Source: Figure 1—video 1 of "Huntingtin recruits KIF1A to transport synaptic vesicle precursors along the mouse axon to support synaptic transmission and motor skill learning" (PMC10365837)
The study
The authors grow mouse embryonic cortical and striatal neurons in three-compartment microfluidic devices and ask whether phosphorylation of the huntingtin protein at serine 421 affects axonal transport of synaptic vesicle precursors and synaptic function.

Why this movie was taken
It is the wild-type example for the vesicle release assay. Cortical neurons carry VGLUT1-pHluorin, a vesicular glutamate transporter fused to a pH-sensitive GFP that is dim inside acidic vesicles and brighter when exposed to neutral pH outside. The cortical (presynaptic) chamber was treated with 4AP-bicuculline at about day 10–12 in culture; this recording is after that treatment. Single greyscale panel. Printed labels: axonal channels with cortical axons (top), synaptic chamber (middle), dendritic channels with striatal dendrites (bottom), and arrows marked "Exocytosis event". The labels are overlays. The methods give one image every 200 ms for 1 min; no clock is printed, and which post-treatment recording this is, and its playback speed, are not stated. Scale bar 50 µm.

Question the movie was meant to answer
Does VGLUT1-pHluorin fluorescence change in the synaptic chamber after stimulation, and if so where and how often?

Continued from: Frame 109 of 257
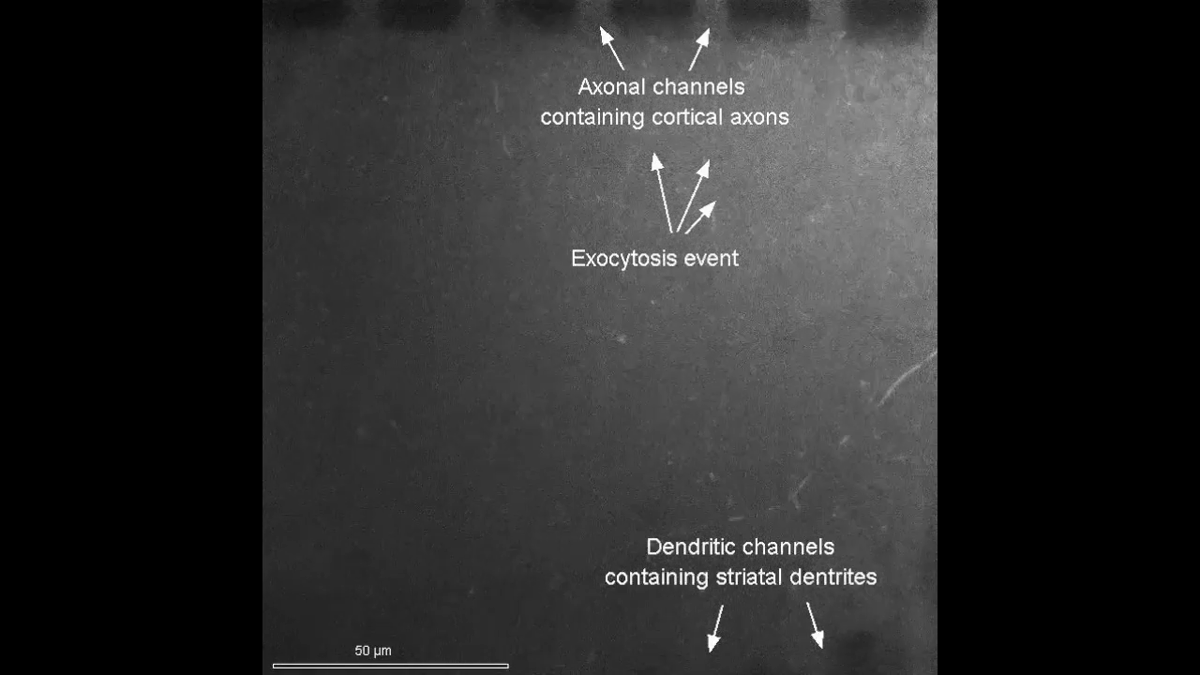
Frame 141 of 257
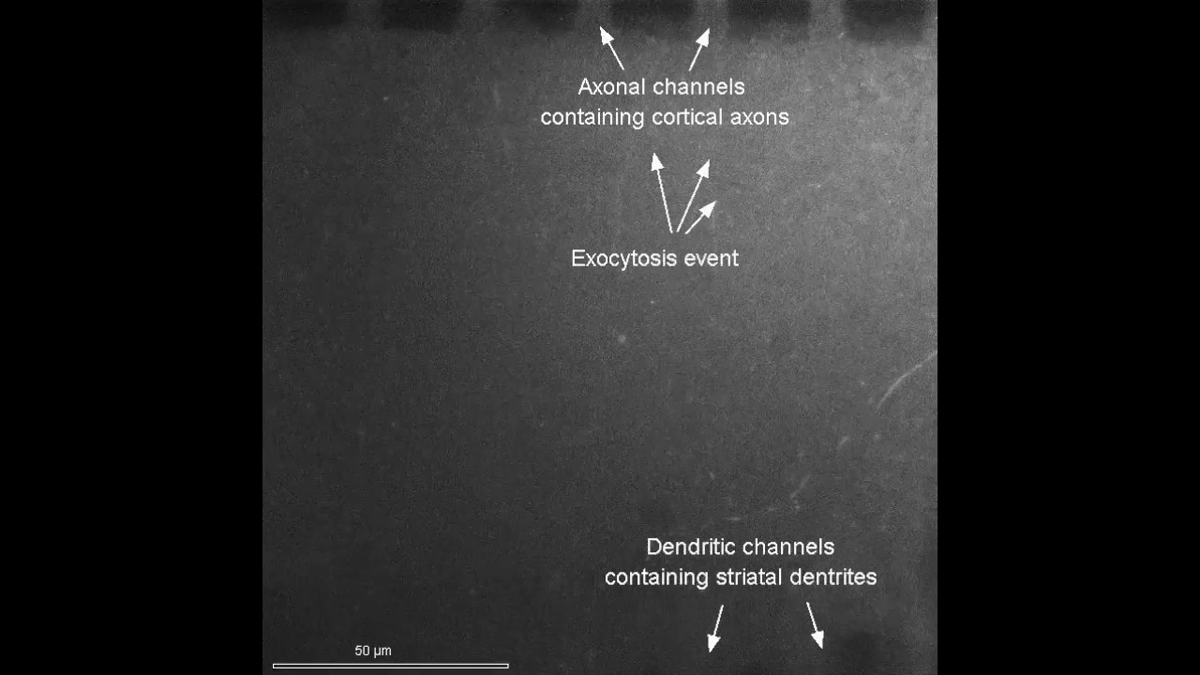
A cortical terminal among the marked sites lights briefly and brightly. A compact VGLUT1-pHluorin spot appears between the left and middle exocytosis arrows right at the start of this interval, holds its place for about four frames, and is gone. It is close in brightness to the strongest spots so far, and lasting several frames at one point makes random noise unlikely. One or a few vesicles fusing, followed by rapid loss of the reporter, would fit, and so would a particle or a few molecules blinking.

The two longer-lived sites below the channel wall go dark within a few frames of each other early on, one after more than seventy frames of signal. Later, several new spots come on among the haze beyond the arrows within about a dozen frames. One of them is still lit at the end. The central punctum holds steady, while the bright neurite keeps fading with the haze. Release, if this is release, stays scattered over separate sites and does not sweep the chamber.

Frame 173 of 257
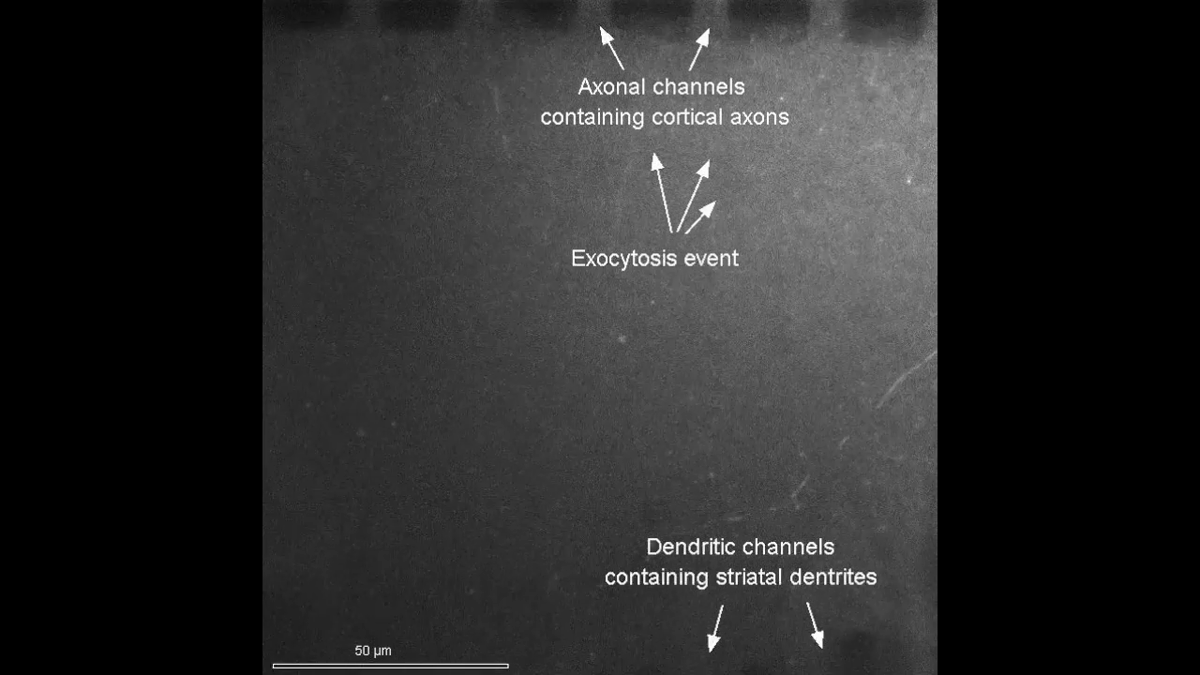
A cortical terminal gives one of the strongest candidates for exocytosis so far. A compact VGLUT1-pHluorin spot switches on past mid-interval near the edge of the synaptic chamber, roughly 40 µm from the shortest exocytosis arrow. It rises over about three frames and stays in the same place to the end, with no measurable spread into the surrounding haze. A rise followed by a plateau is what a fixed bouton should show when vesicle lumens open to neutral medium and the reporter has yet to leave. A bright particle settling there remains possible.

Two other sites respond. A dimmer spot comes up for about six frames between the middle and shortest arrows, 4-5 µm from either tip, as the edge spot is rising. In the last few frames another switches on nearer the axonal channels, where a weak glow had been seen earlier, and is still lit. The spot left open in the last note fades early, after eight frames in one place. The central punctum is unchanged and the neurite still fades slowly.

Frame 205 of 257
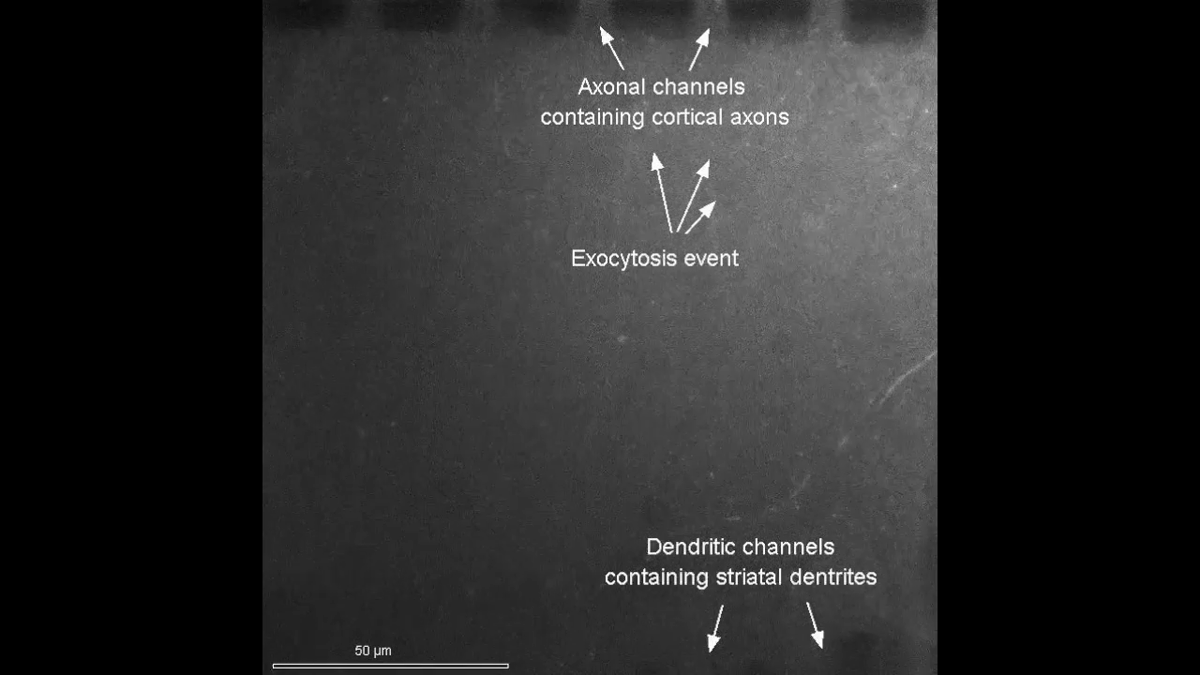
The cortical terminal that brightened near the chamber edge now loses its signal in steps. Its VGLUT1-pHluorin spot falls to a lower plateau at the start of this interval, holds there for about ten frames, and then drops to baseline within about two. Retrieval of fused vesicles in two lots could do this. So could bleaching of a few reporter molecules, since a smooth decay from reacidification or spread along the membrane is not seen.

As it goes out, a second spot switches on about 3 µm away. The two coexist for about two frames, so this is not simply one particle moving; they are probably neighbouring boutons, perhaps on one axon. The new spot dims twice for a few frames, recovers in place, and is lit at the end, so renewed fusion or flicker is possible.

The spot nearer the axonal channels stays lit for most of the interval, then drops abruptly and leaves a weak, unsteady glow. A further spot between it and the edge comes and goes. Release still looks local and unsynchronised.

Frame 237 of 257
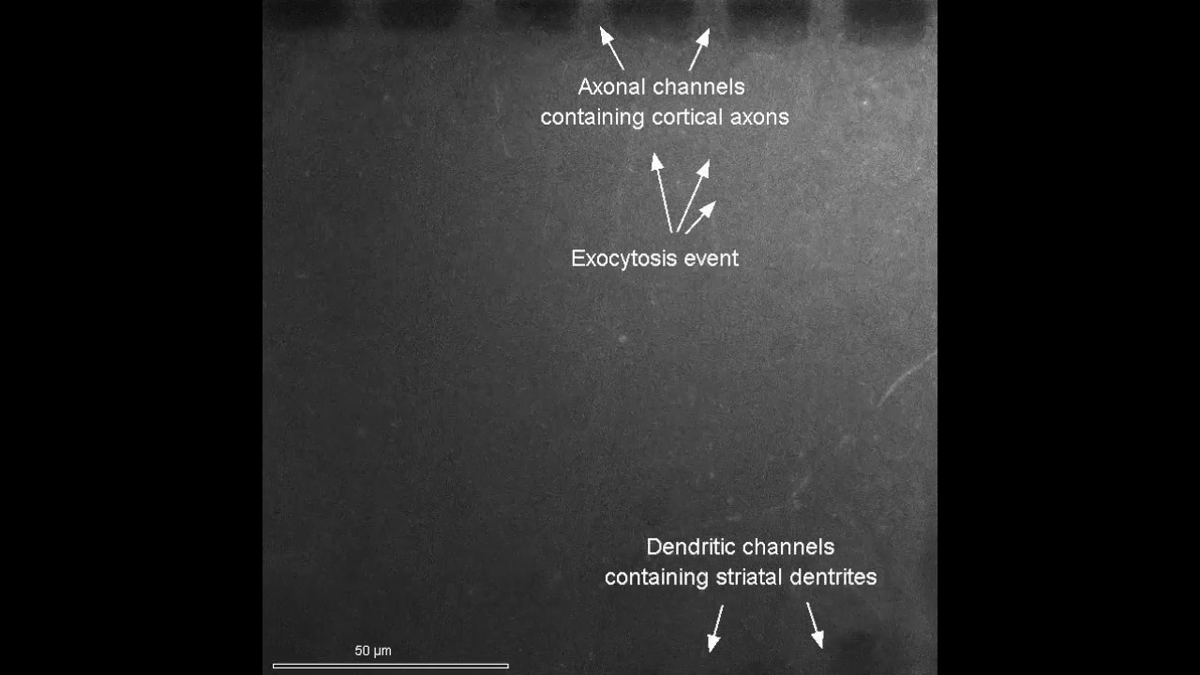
A cortical terminal at the left arrow gives one of the brightest and shortest candidate releases of the recording. A compact VGLUT1-pHluorin spot appears about 2 µm beyond the arrow tip past mid-interval, at a fixed place for three frames, and then vanishes between one frame and the next. Its strength makes noise unlikely. Fusion with very fast loss of reporter fits, but so sudden an end would also suit a passing particle or molecules switching off. Measurable spread into the surrounding membrane, as seen after single fusions in other cultured neurons (PMC5974336), is not apparent.

The second chamber-edge spot goes dark at the outset in one step. A new spot closer to the axonal channels switches on around mid-interval and is still lit at the end, and another lights for about seven frames in the middle of the chamber. A faint punctum about 10 µm from the central one, on its axonal side, only flickers around a steady level, so it belongs with the standing reporter. Release, if that is what these are, stays scattered across separate sites.

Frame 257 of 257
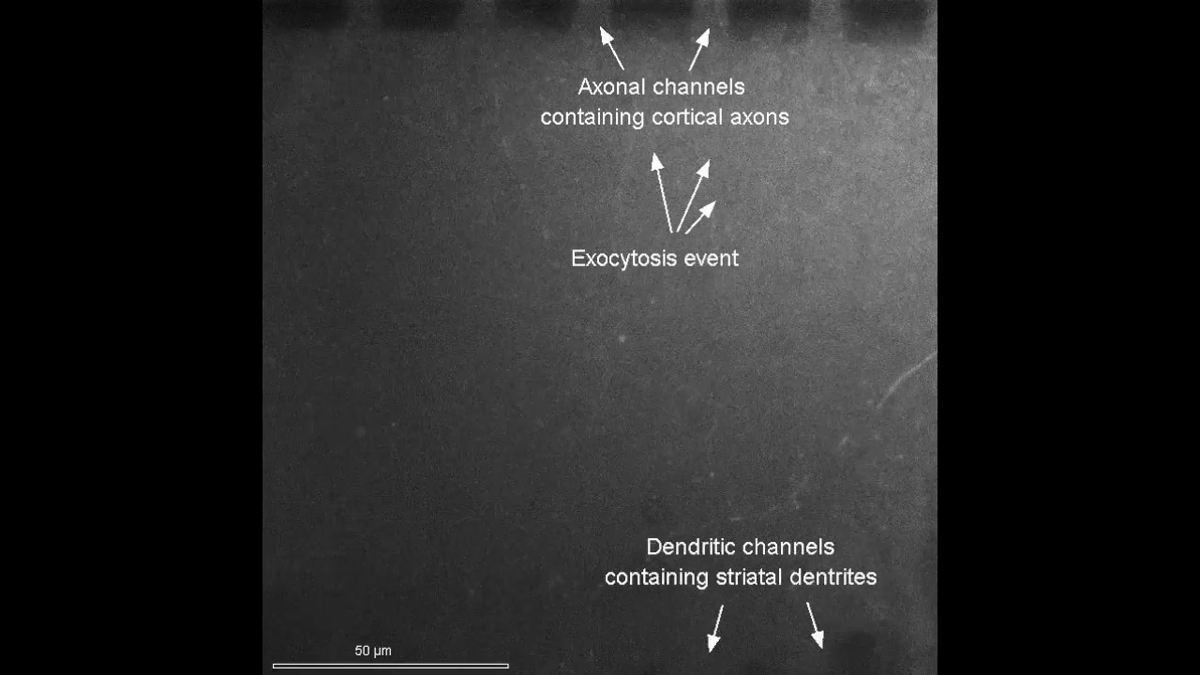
The cortical terminals end the recording with scattered candidate releases and no spreading wave of fusion. The spot nearer the axonal channels goes out in the first frames after about sixteen frames in one place, so it was no passing blink. Another switches on near the chamber edge on the axonal side and lasts about six frames with abrupt start and end. Midway, a small VGLUT1-pHluorin spot stands about 5 µm beyond the shortest exocytosis arrow for a single frame, too short to separate from noise.

The central punctum and the fainter one near it persist, consistent with standing exposed reporter, while the bright neurite now stands out little more than half as much as at the start, most simply through bleaching.

Overall, most reporter probably stays quenched while separate sites switch on and off, several of them at or near the arrows. Their step-like ends are not clear proof of vesicle retrieval, and without a pre-treatment recording here they cannot be attributed to 4AP-bicuculline.

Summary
Glutamatergic boutons keep vesicle interiors acidic with a proton pump, which powers glutamate loading and quenches VGLUT1-pHluorin. Fusion exposes the reporter to neutral medium, and retrieval and reacidification dim it again. Cortical axons carried this reporter into the synaptic chamber after 4AP-bicuculline was applied to their own chamber.

No clock is printed, so I time events by frame; if one frame were one 200 ms image, the movie would span about 51 s. Compact spots switch on and off at fixed places from about frame 13 onward. The clearest are a site below the channel wall (frames 13-29 and again 37-112), the shortest-arrow tip (34-48), a point between the left and middle arrows (111-114), two chamber-edge neighbours (about 160-185 and 182-205) and the left-arrow tip (225-227). A bright neurite and a central punctum persist, probably holding standing unquenched reporter; the neurite's contrast falls by nearly half, most simply through bleaching.

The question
Yes, VGLUT1-pHluorin fluorescence changes in the synaptic chamber, as brief, local spots with no chamber-wide brightening. From frame 37, when the title had cleared, a strict threshold finds about 40 of them, or one every five or six frames, and no dimming of equal strength. About two-thirds lie beyond the arrows on the axonal side, where the haze is also brightest. They last a median of six frames, from 3 to about 70. The rate depends on the threshold, and the weaker spots may be noise.

Two arrowed sites have clear events and the space between the left and middle arrows has a third; I saw no equally strong one at the middle tip. Release is a good explanation for these spots but not the only one, because most end in one or two frames. Without a matched pre-treatment recording, this movie cannot show that 4AP-bicuculline caused them.

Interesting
1. Many spots behave like a switch, with sudden rise, plateau and sudden loss. Reacidification of single vesicles has been reported to take about 0.5-1 s (cited in PMC4117485), which would look gradual at 200 ms per frame. Some spots may therefore end by bleaching or blinking of a few reporter molecules. Confidence is moderate, because the true frame interval is unknown. Bafilomycin should prolong true fusion signals, and changing the light intensity should alter bleaching-limited lifetimes.

2. Some sites were lit again, and two chamber-edge sites 3 µm apart lit in succession with about two frames of overlap. They may be reused release sites and neighbouring boutons on one axon. Confidence is low to moderate. Axonal calcium imaging with bouton and postsynaptic markers would test it; tetrodotoxin should abolish spike-driven events.

3. Event spots are about 0.7 µm across, whereas the central punctum is about 1.3 µm and never switches off. It may be a standing pool on the surface or in a weakly acidic compartment, or debris. Confidence is high that it persists, low on its cause. A brief acidic wash should quench only surface reporter, and ammonium chloride should reveal the acidic pool.

